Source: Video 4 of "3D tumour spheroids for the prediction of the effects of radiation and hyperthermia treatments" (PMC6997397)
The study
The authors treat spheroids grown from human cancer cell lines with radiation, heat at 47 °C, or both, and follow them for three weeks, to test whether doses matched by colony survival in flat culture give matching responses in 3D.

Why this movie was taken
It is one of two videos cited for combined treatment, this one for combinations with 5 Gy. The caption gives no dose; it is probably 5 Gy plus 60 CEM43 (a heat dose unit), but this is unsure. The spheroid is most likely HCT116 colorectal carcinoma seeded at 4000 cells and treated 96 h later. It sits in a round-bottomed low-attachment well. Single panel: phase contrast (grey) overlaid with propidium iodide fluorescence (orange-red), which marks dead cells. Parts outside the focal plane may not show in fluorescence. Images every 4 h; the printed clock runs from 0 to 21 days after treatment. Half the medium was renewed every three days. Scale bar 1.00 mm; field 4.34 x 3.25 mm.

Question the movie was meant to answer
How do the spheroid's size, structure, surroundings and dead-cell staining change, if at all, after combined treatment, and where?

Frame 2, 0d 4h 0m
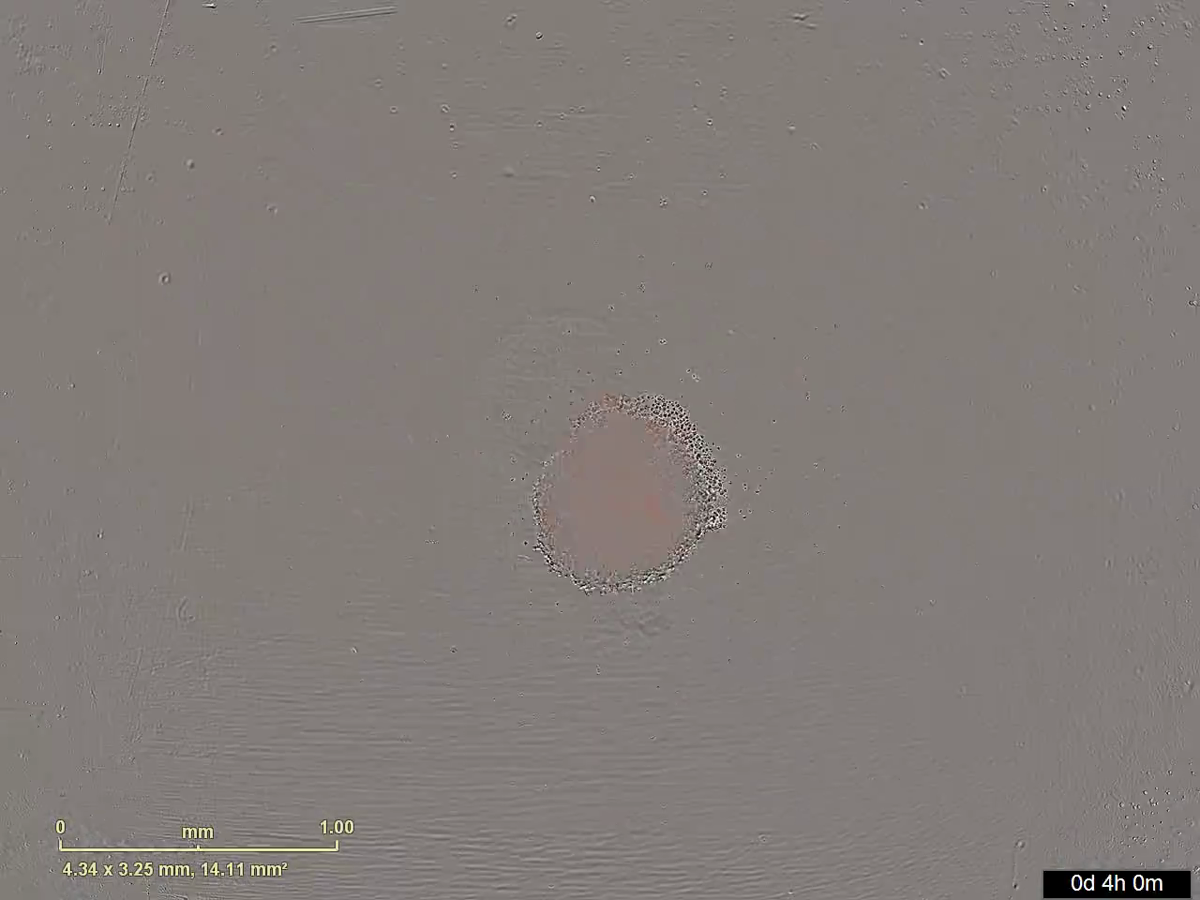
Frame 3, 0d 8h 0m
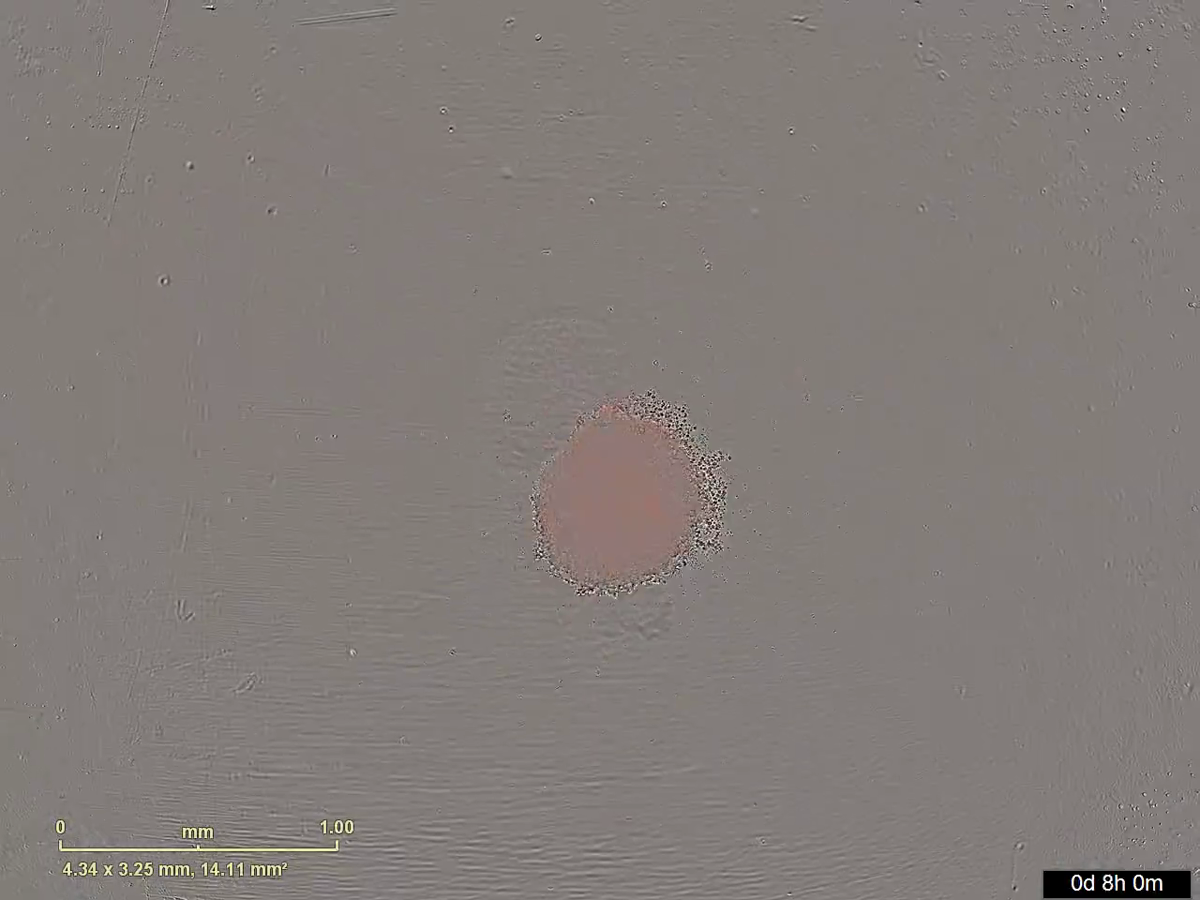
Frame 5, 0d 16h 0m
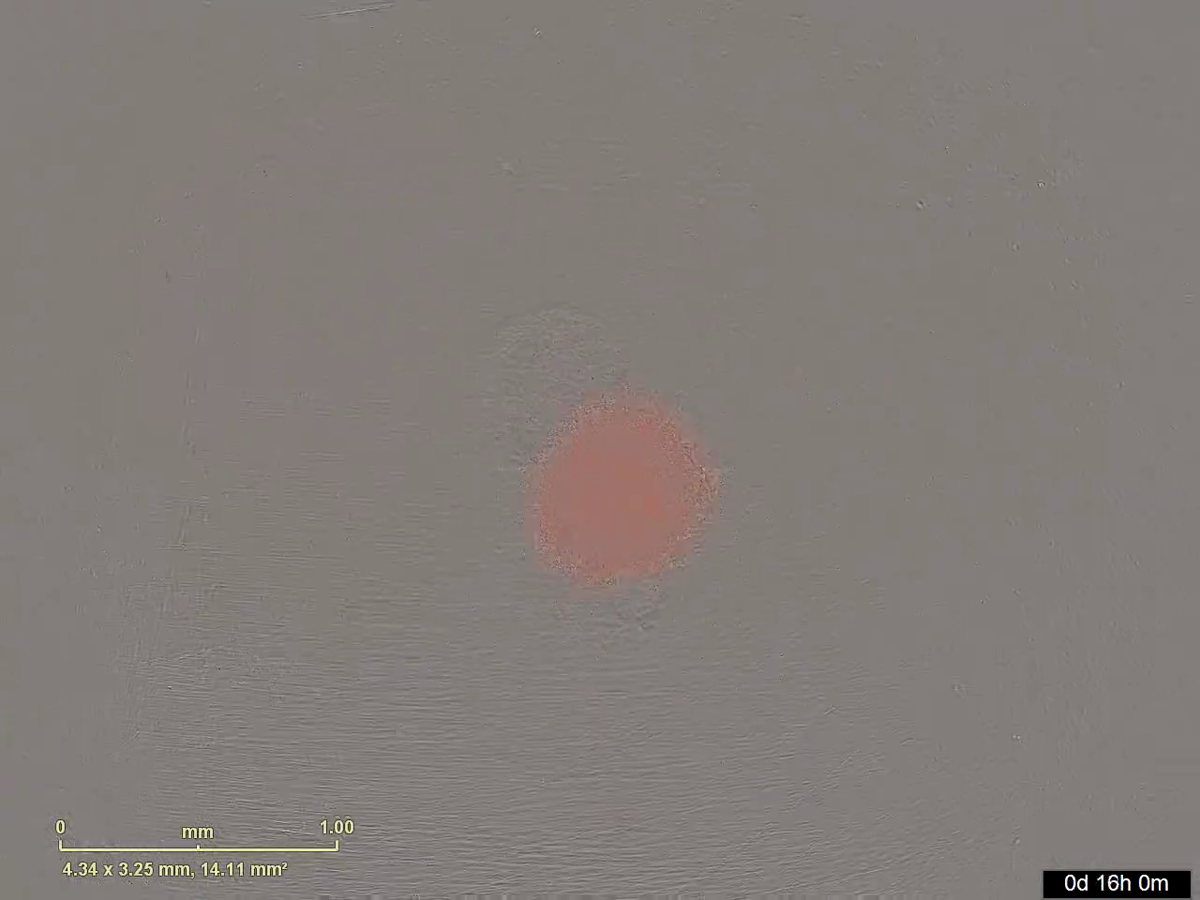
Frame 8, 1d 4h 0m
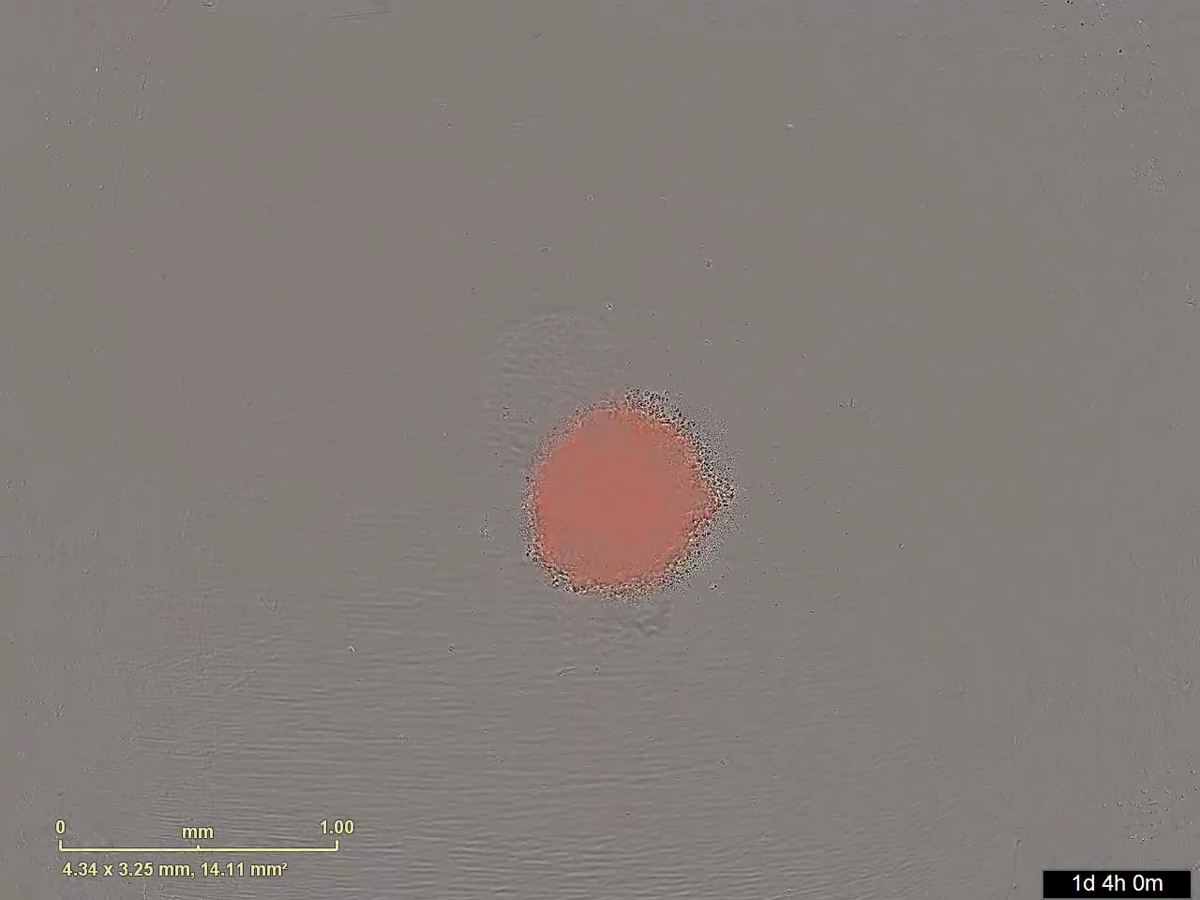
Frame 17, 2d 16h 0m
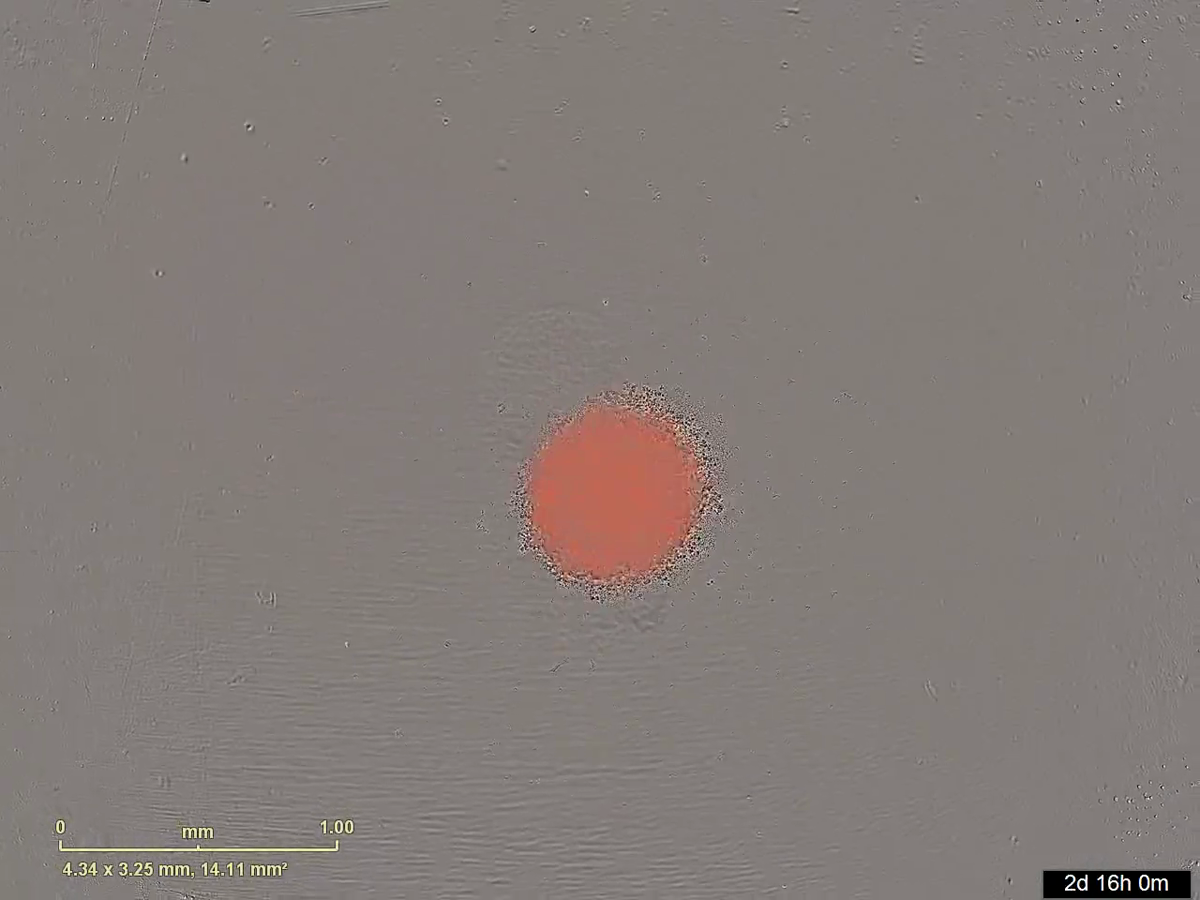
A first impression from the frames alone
The collar behaves as a consolidated, dye-poor layer and not as loose debris. Seen: the granular ring stays largely propidium iodide-negative for three weeks. From about day 9 the same rounded lumps keep their places on its edge, through repeated 0.1–0.2 mm plate shifts. Its outline widens from about 0.74 to 0.88 mm while the body shrinks. Background: half the medium was renewed every three days, which should disturb loose grains, and a curved low-attachment well should gather them toward its lowest point. Inference: something binds the collar, such as released DNA, matrix, residual junctions or living cells attached to each other or to the well. Dye exclusion for this long is easy to explain if the grains lack DNA. It would also fit a minority of intact, arrested cells, which would change the reading from complete kill to dormancy.

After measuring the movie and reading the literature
The still collar can be settled debris
The grainy ring around the treated tumour ball does keep its layout for about two weeks, but in one sister movie a ring that was visibly washed loose became just as still within a few days, so stillness alone does not show that the ring is glued together or alive.

What is not tested comes first: the main movie shows no disturbance that could separate a bound collar from settled grains. There is no live stain on the collar, and the only wash on film is one event in one well with a different treatment.

What is seen: the spheroid shrinks (stained body 615 to 420 um, frames 8-121) inside a granular ring whose outline widens from about 875 to 984 um. The outer ring largely keeps its layout. Between frames 58 and 123, 58-77% of patches are found again within 3 px in each pair compared (for example 58/95 for frames 73->91 and 96/151 for 99->121), against 0/95 with deliberate misalignment. The rest are not re-matched, and the zone beside the receding body is not trackable.

Does stillness mean binding? The plate shifts do not test it: surroundings and collar move together, and Videos 1 and 3 jump at the same frames. Background patches persist better in five of six pairs, but some may be plate marks. The best comparison is Video 2. Its collar was fully still before day 7 (47/47 patches, frames 40->42), yet it was swept off at frame 43 and had re-gathered by 45. The grains first moved or rearranged: 25/172 still over 45->46, when the main collar gave 76/80. They then settled: 116/154 by 50->51, 157/167 over 106->121, against 99/142 in the main movie. So in this one case loose debris became as still as the collar in question. The early mobility and the slow rise count partly for the reader: some consolidation with time, by packing or binding, is real in Video 2.

Dye poverty holds for the outer rim (2-5 units against 76-98 in the body, frames 49-121), less so further in. The washed Video 2 grains are also blank. The authors attribute unstained outer corona to the U-shaped well and focal plane, and PI was replenished. A blank rim is therefore weak evidence about DNA or life.

The paper already names the collar a corona of shed dead cells and shows it in Figs 1D, 3D, 4E and 7. The 20 Gy collar in Fig 3D stays compact, so the Video 2 scatter is probably a handling event (inference). The nearest independent paper opened, PMC12056507, calls such debris common after radiotherapy. What remains unreported is the measured stillness and the re-settling, both minor. Gentle pipetting of matched wells, with a live stain, would decide between packing, binding and living cells.

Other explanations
1. Collar bound by DNA, matrix or junctions, as the main cause (about 15%). For: compact, still at 76/80 over one interval when the washed collar was at 25/172; washed grains grow stiller over days, which could be binding as well as packing. Against: the Video 2 collar was just as still before it came apart (47/47), so stillness does not predict cohesion. The treatments differ, so it is not excluded here.
2. Intact, arrested, PI-excluding cells in the collar (about 10%, may coexist). For: rounded lumps, weak PI. Against: no growing body seen in the collar by frame 127, unlike Video 1 where pale round bodies enlarge in the corona; focal-plane loss explains a dim rim. No live stain, so untested.
3. Duplicated or compressed frames: only frame 128 is a duplicate; the misaligned control gives 0/95. Rejected.
4. PI exhaustion: unlikely, PI was in the replacement medium.

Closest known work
PMC6997397 (source, opened): same collar, named a corona of shed dead cells, with the focal-plane reason. Left over: the measured stillness, and the wash and re-gathering in Video 2.
PMC12056507 (opened, keyword passages): nearest independent paper; radiotherapy regularly makes spheroids shed dead cells, and debris can cover a much larger area than the spheroid. It is about segmentation; the passages read do not track grains.
PMC6881451 (opened, keyword passages): same group's model of HCT116 spheroids, heat-killed cells cleared at once; no lasting collar in the passages read.
Five searches showed no title or opening about a bound, dye-excluding debris layer; not a full-text search.

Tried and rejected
Plate shifts as a shaking test: rejected, surroundings move with the collar. Background specks as proof of unbound debris: weakened, since too few can be shown to have arrived during the film. My first statement that the washed pattern held from frame 45 was wrong for the first day and weak for the first days; corrected by checks. Whole-collar correlation over long intervals: too weak (0.05-0.08). Registration failed across the wash (42->45, 0.01) and for Video 1 51->58 (0.01), so the wash rests on viewing frames. Video 1 is mostly unmatched early (10/151 for 33->43; 2/214 for 58->73 with doubtful alignment, 0.02). Scripts in checks gave no output and a check failed; rewritten. Outline at frame 127 discarded.

